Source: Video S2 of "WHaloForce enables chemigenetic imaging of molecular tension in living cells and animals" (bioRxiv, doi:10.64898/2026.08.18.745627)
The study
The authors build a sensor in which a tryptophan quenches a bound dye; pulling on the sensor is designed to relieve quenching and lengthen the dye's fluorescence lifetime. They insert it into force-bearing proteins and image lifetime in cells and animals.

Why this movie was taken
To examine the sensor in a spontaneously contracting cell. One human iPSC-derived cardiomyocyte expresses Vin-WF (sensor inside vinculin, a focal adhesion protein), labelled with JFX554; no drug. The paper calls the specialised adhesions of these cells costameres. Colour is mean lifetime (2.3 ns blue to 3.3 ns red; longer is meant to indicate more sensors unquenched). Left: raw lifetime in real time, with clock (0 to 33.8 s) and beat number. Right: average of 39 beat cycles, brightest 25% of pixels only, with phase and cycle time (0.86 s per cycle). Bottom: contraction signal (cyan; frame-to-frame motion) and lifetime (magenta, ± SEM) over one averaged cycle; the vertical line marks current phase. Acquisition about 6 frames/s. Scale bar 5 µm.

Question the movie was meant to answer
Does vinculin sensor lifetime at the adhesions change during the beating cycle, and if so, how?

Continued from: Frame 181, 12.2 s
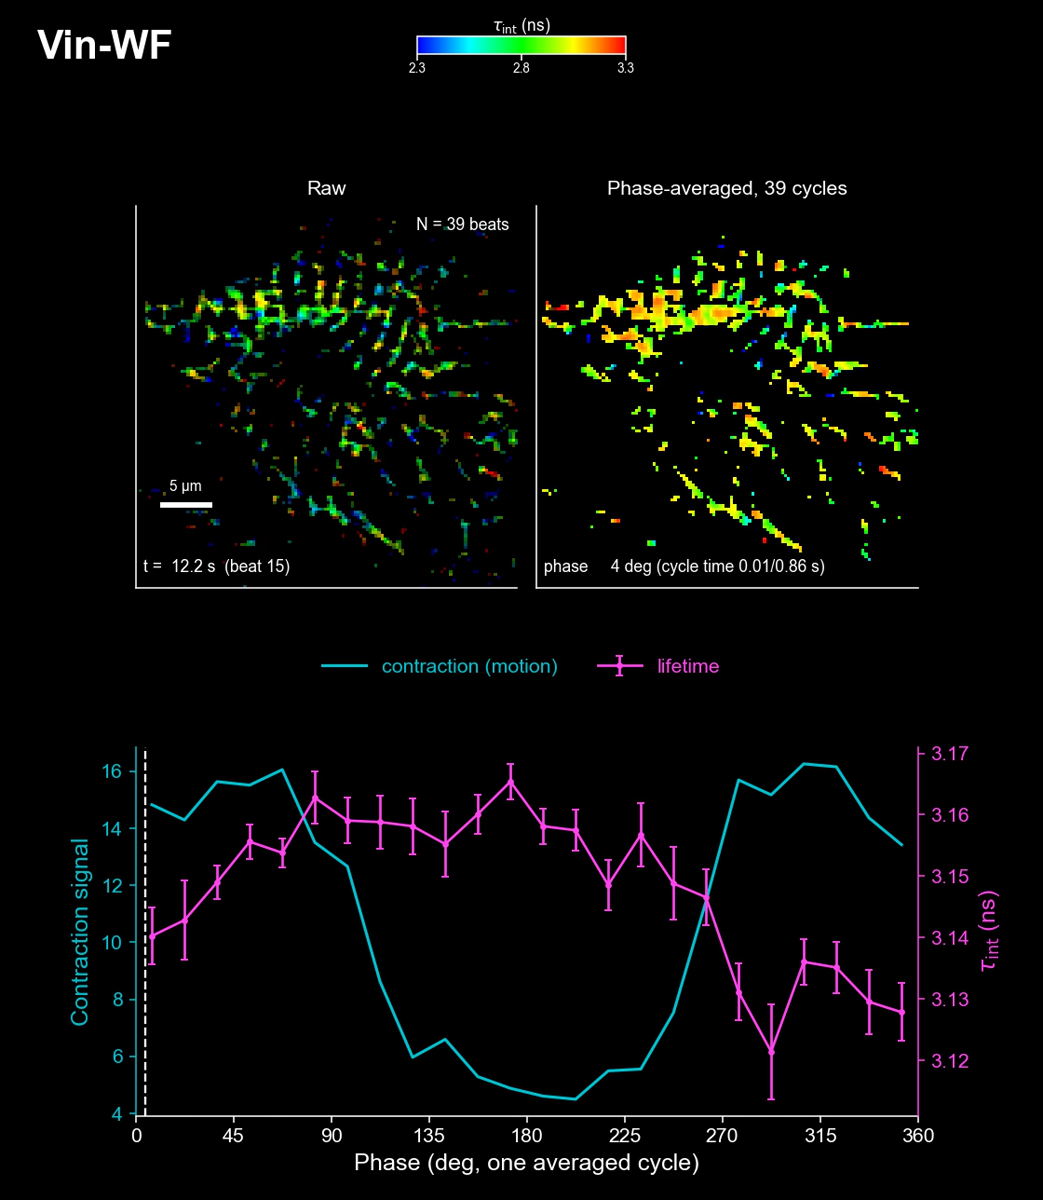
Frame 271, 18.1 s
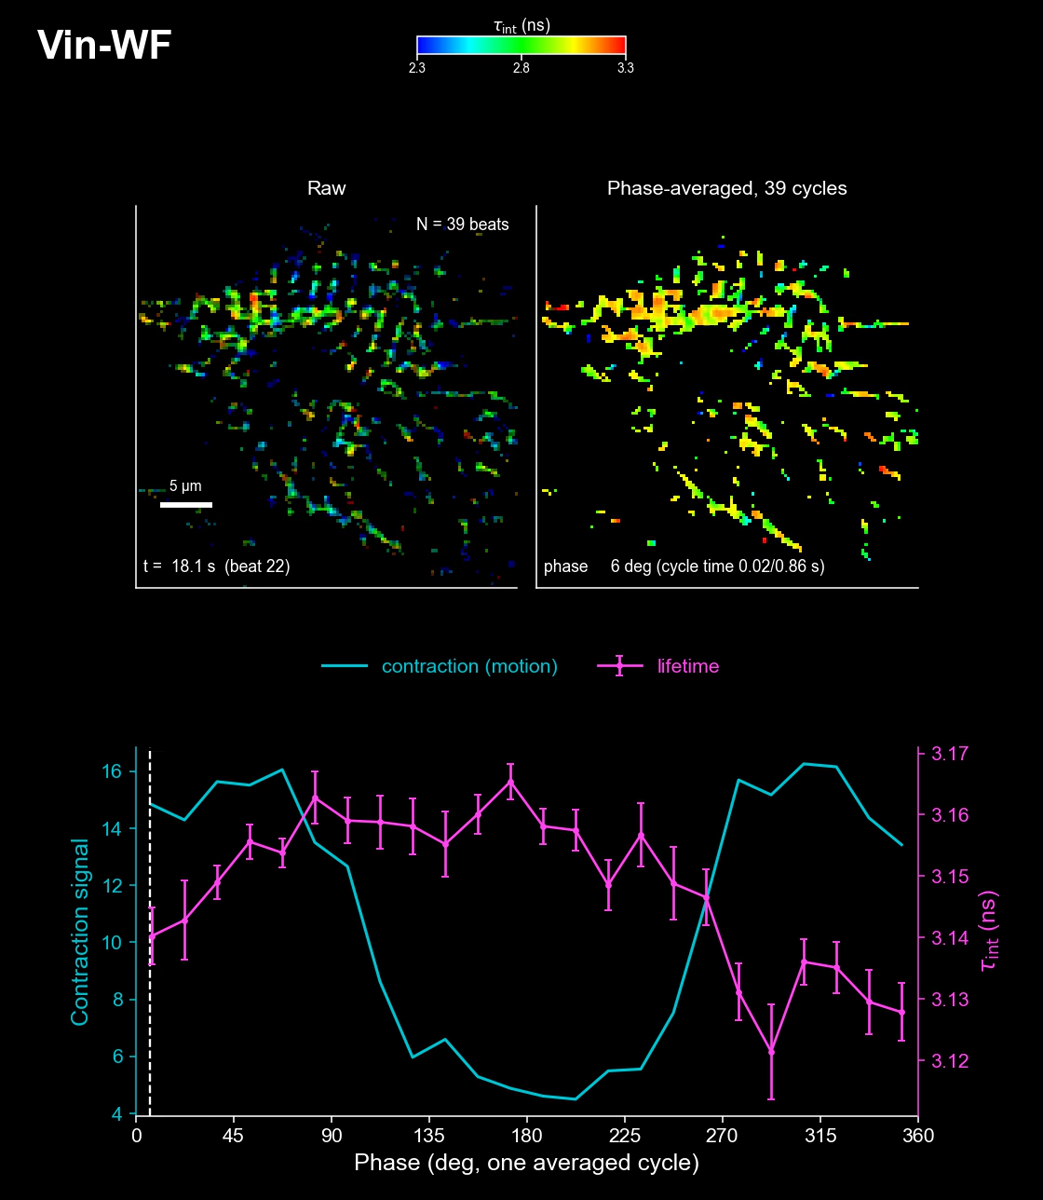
The cardiomyocyte keeps the same rhythm, about one beat per 0.85 s through beat 22, on a vinculin scaffold that shows no clear remodelling. In beat 21 its adhesions rest from about 17.2 to 17.7 s, jump roughly 1.5 µm toward the tapered end at 17.9 s, and are nearly back by 18.1 s, supporting diastole as the longer state.

The displaced state again coincides with the averaged lifetime fall, and the adhesions return as averaged lifetime begins to recover. If the sensor reports load, vinculin on average would lose tension during shortening and regain it once the cell relengthens.

Individual adhesions may not follow that average. In the displaced live frame, the central cluster and upper-left ladder show longer lifetimes than just before or after. Contraction might load these sites while others unload, but noise or a focus change could also explain one frame. My cell-wide "less tension during contraction" is therefore best kept to the average.

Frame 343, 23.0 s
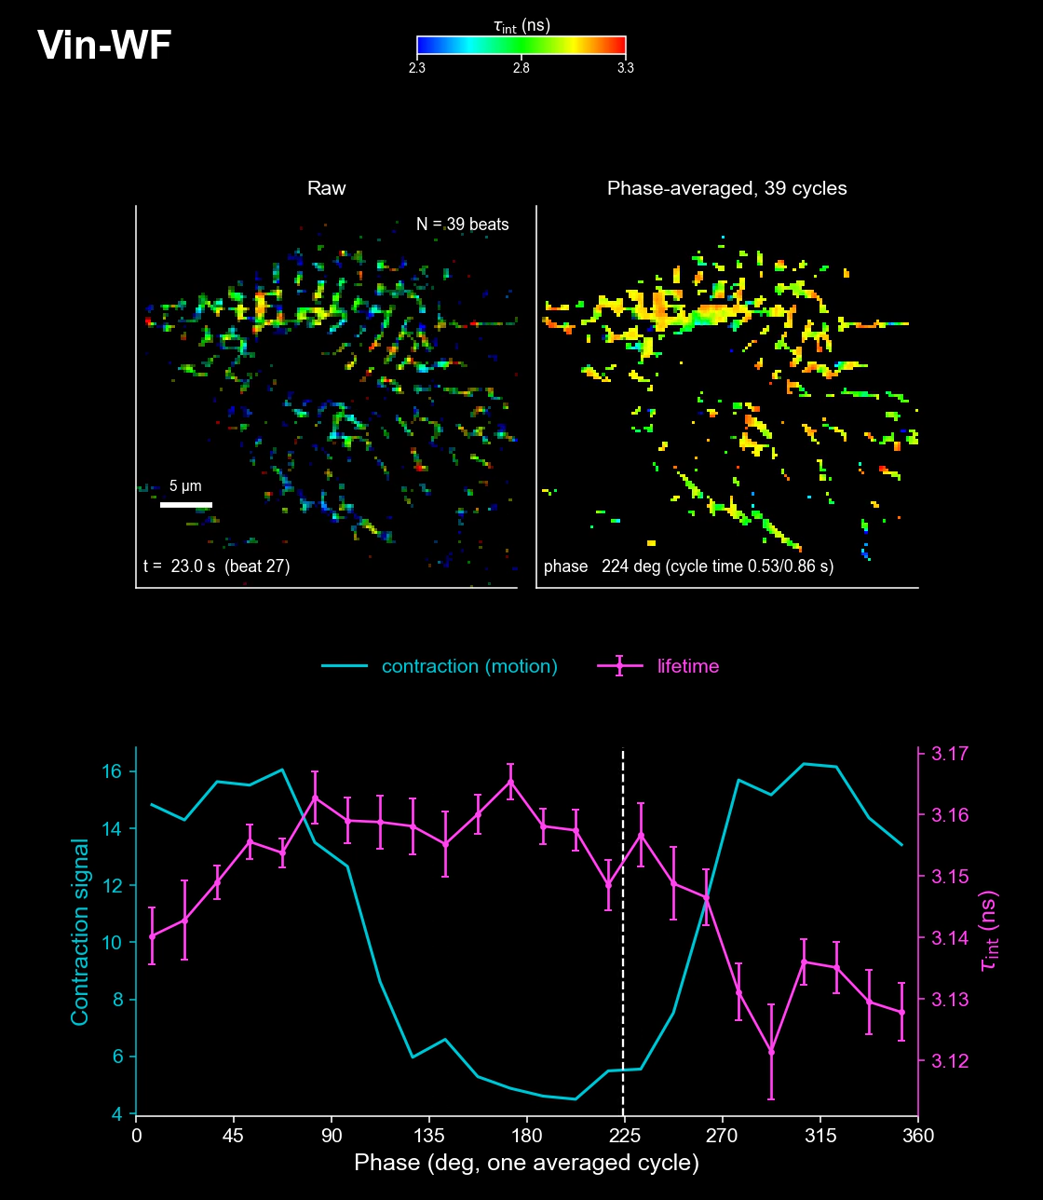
The cardiomyocyte keeps its pace, five more beats in 4.9 s, and its vinculin scaffold is not visibly remodelled. In beat 27 adhesions hold still from about 22.5 to 22.8 s. By 23.0 s the central cluster has moved about 1.3 µm and the lower streak about 1 µm toward the tapered end, while the upper-left ladder and the upper right-hand streak have moved only about 0.2 µm.

That streak is not firmly fixed: in the previous beat, at 22.3 s, it was displaced about 1.2 µm. The frame at 23.0 s therefore catches contraction just beginning. The upper part of the cell was probably recorded a fraction of a second before the lower part, so apparent order within one frame is not a mechanical sequence. At full pull the tip and ladder move about half as far as the centre and right side, which suggests shortening toward the tapered end.

The central cluster shows longer lifetimes when displaced at 22.1 s but shorter ones at 23.0 s, so my suggestion that contraction loads it is not reproducible in single beats.

The live cell is already displaced while the averaged replay, at 224°, is still quiet, near 3.15 ns. Displacement and the short-lifetime phase therefore match only within a sampling interval; lower average vinculin tension during contraction remains plausible, but sliding or focus changes could contribute.

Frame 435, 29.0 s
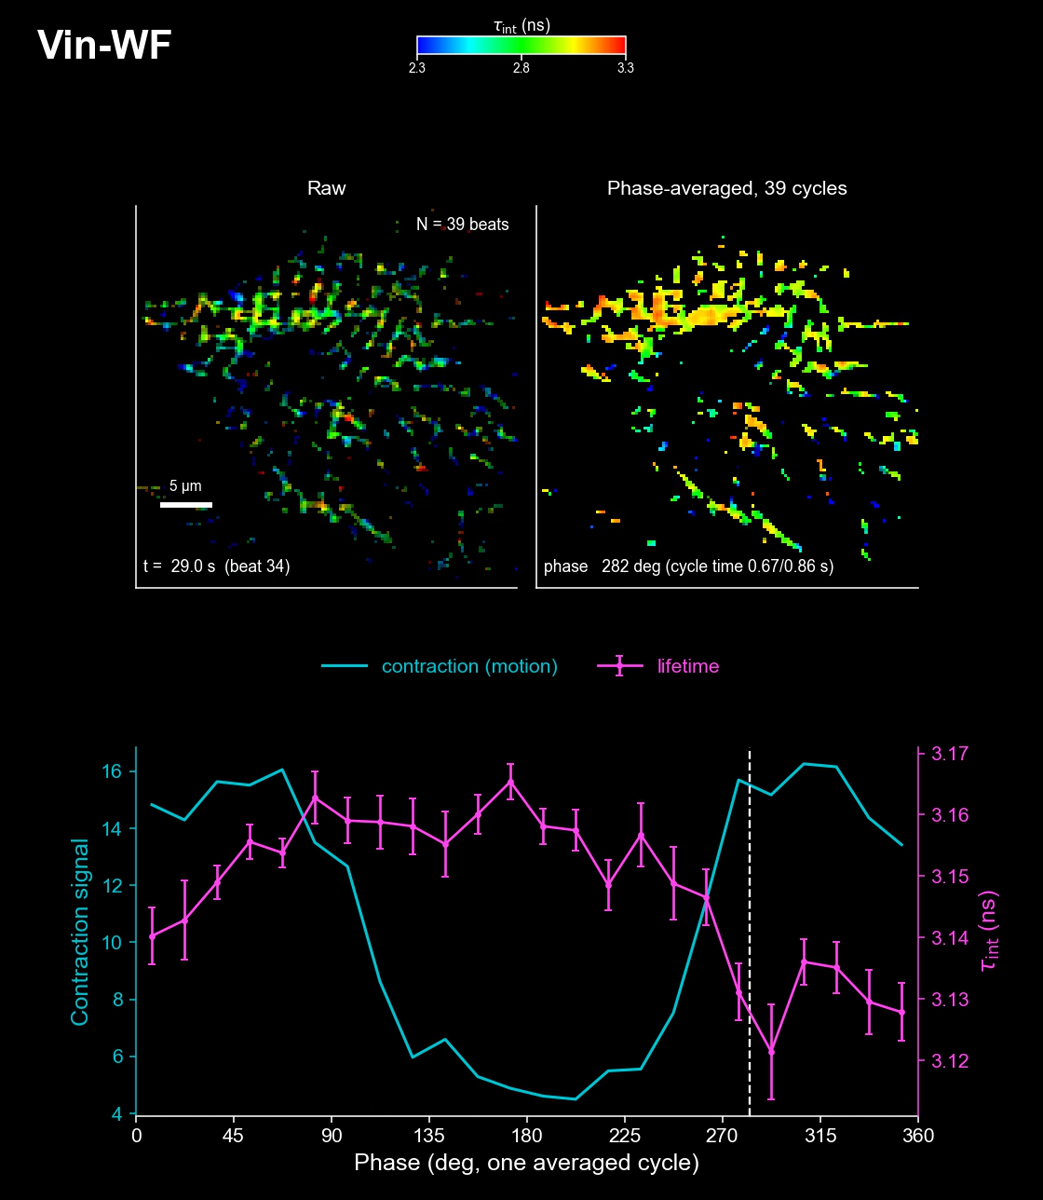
The cardiomyocyte keeps its pace, adding seven beats in 6.0 s, and by beat 34 its vinculin scaffold shows no clear remodelling. The central cluster and lower streak are pulled toward the tapered end at 28.2 s. At 28.4 s the lower streak is nearly back while the cluster and right-hand bars are still 0.8–1 µm displaced; all rest from 28.5 to 28.9 s and are pulled again by 29.0 s. Contraction therefore probably strains elastic attachments that recoil fully each beat.

This time the pull coincides with the averaged short-lifetime phase (282°, about 3.13 ns), and rest falls on the long one. That favours lower mean vinculin tension during shortening, within the limits of 0.17 s sampling.

In the average, right-hand and lower adhesions read shorter than at 224°, while the upper-left ladder reads slightly longer, so load may shift toward the tapered end. The same split separates sites that slide about a micrometre or more from those that slide about half that, and adhesions leaving the fixed measuring region could produce it without any change in tension. Live, the displaced central cluster reads longer now but shorter at 23.0 s, so single beats remain unreliable.

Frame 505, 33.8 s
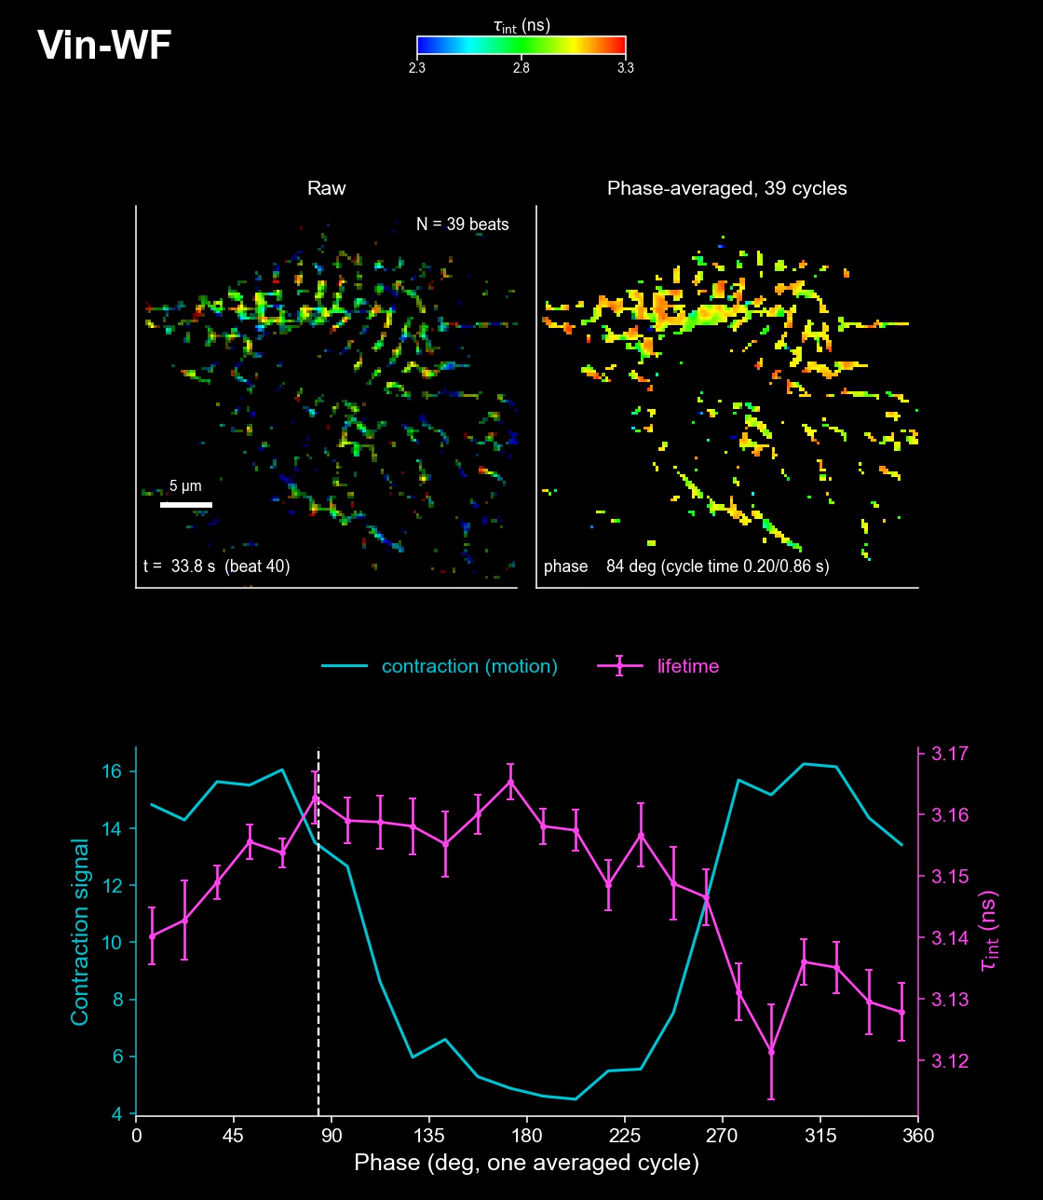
The cardiomyocyte finishes its run of about 39 beats at the same pace, on a vinculin scaffold with no visible remodelling. In beat 39 its adhesions rest from 32.9 to about 33.3 s. The central cluster is pulled about 1.3 µm toward the tapered end at 33.4 s, is mostly back by 33.6 s and rests again by 33.8 s.

Here the pull falls at about 304 to 360° of the replay, when averaged lifetime is about 3.13 ns, and the return accompanies the rise to 3.16 ns by 84°. The measured lifetime is therefore longer at rest and shorter during contraction, by about 0.04 ns. If this reports load, costameric vinculin probably carries resting tension that shortening partly relieves.

That inference is weak. The average uses one fixed region throughout, and the signal inside it drops by about 30% when adhesions are pulled. Places that lose most of their vinculin signal shorten by about 0.27 ns, whereas places that keep it shorten by only about 0.03 ns and those that gain it lengthen. From 282° to 84°, right-hand and lower adhesions lengthen as they slide back, while parts of the upper ladder shorten. Adhesions leaving and re-entering the region, and perhaps dimmer or less loaded vinculin between them, could thus produce much of the dip.

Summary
Vinculin links integrin adhesions to actin, so in a cardiomyocyte it is positioned to carry both resting tension and the pull of each contraction. This cell beats every 0.86 s from 0 to 33.8 s, entering beat 40. In each of 39 excursions its ladder-like costameres and longer plaques rest for roughly half a second, then a brief contraction of about 0.2–0.35 s pulls them toward the tapered end (for example 0.7–0.9, 11.8, 17.9, 23.0 and 33.4 s). The central cluster moves about 1.4 µm, the right-hand bars and streak 1.2–1.3 µm, the lower streak about 1 µm, and the tip and upper-left ladder 0.5–0.6 µm. All return without lasting drift, so the attachments or the substrate recoil elastically, and vinculin adhesions show no visible remodelling. In the 39-beat average, lifetime rises from about 3.14 ns at 0° to 3.16 ns by 84°, holds near there through most of the quiet phase, and falls to 3.12–3.13 ns by 280–295°.

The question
Partly answered. The measured vinculin lifetime does change with the beat: it is longer at rest (3.16 ns, 84–200°) and about 0.03–0.04 ns shorter during contraction (3.12–3.14 ns, 280–360°), several SEM apart. The averaged curve shows this best, with the 84° (33.8 s) and 338° (6.9 s) maps. The match to contraction holds over all beats: live displacement is greatest near 300–320° and nearly gone by 60°. If the sensor reports load, shortening partly relieves resting tension. But the averaged map uses one fixed region, which adhesions partly leave when pulled: signal inside it falls about 30%, and lifetime falls most where signal is lost (about 0.27 ns), little where it is kept (about 0.03 ns). When bright adhesions are followed in the live view, displayed lifetime does not fall, although those values are noisy and limited by the colour scale. Sliding may therefore explain much of the dip, and a tension change is not established. The companion Vin-cpH control shows no beat-locked change, but its adhesions move about 0.6 µm at most, so it does not test a slide this large. One cell and 0.17 s sampling also limit the answer.

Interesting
1. Adhesions differ by region. At 338°, right-hand averaged adhesions read shorter than at 84°, while the upper-left ladder changes little and parts of it lengthen. This could be load shifting toward the tapered end, but it matches how far each region slides. High confidence in the pattern, low in redistribution; track each adhesion with a moving region in Vin-WF and in a Vin-cpH cell that slides as far, alongside traction force microscopy.

2. Vinculin's lifetime follows adhesion position better than speed. It recovers by 56–84° while the motion signal is still high, because the adhesions are already nearly back. Its small early fall near 217° matches the first displaced frames, so unloading before movement is not needed. High confidence in the association, low in its cause; image faster with calcium and sarcomere length to separate force, length and sliding.

3. Adhesions slide over a micrometre and return every beat, and the central and right-hand sites move about twice as far as the tip and upper ladder. They may be loosely coupled to the substrate or on its upper, yielding side, and so shed load. In other cardiomyocytes, talin tension oscillates on substrates of healthy-heart stiffness but is sustained on fibrotic stiffness (PMC5807060), so substrate compliance could matter here. High confidence in the movement, low in its cause; image integrin and substrate beads together on gels of different stiffness, and compare lifetimes of far- and short-sliding sites, with myosin inhibited as a reference.

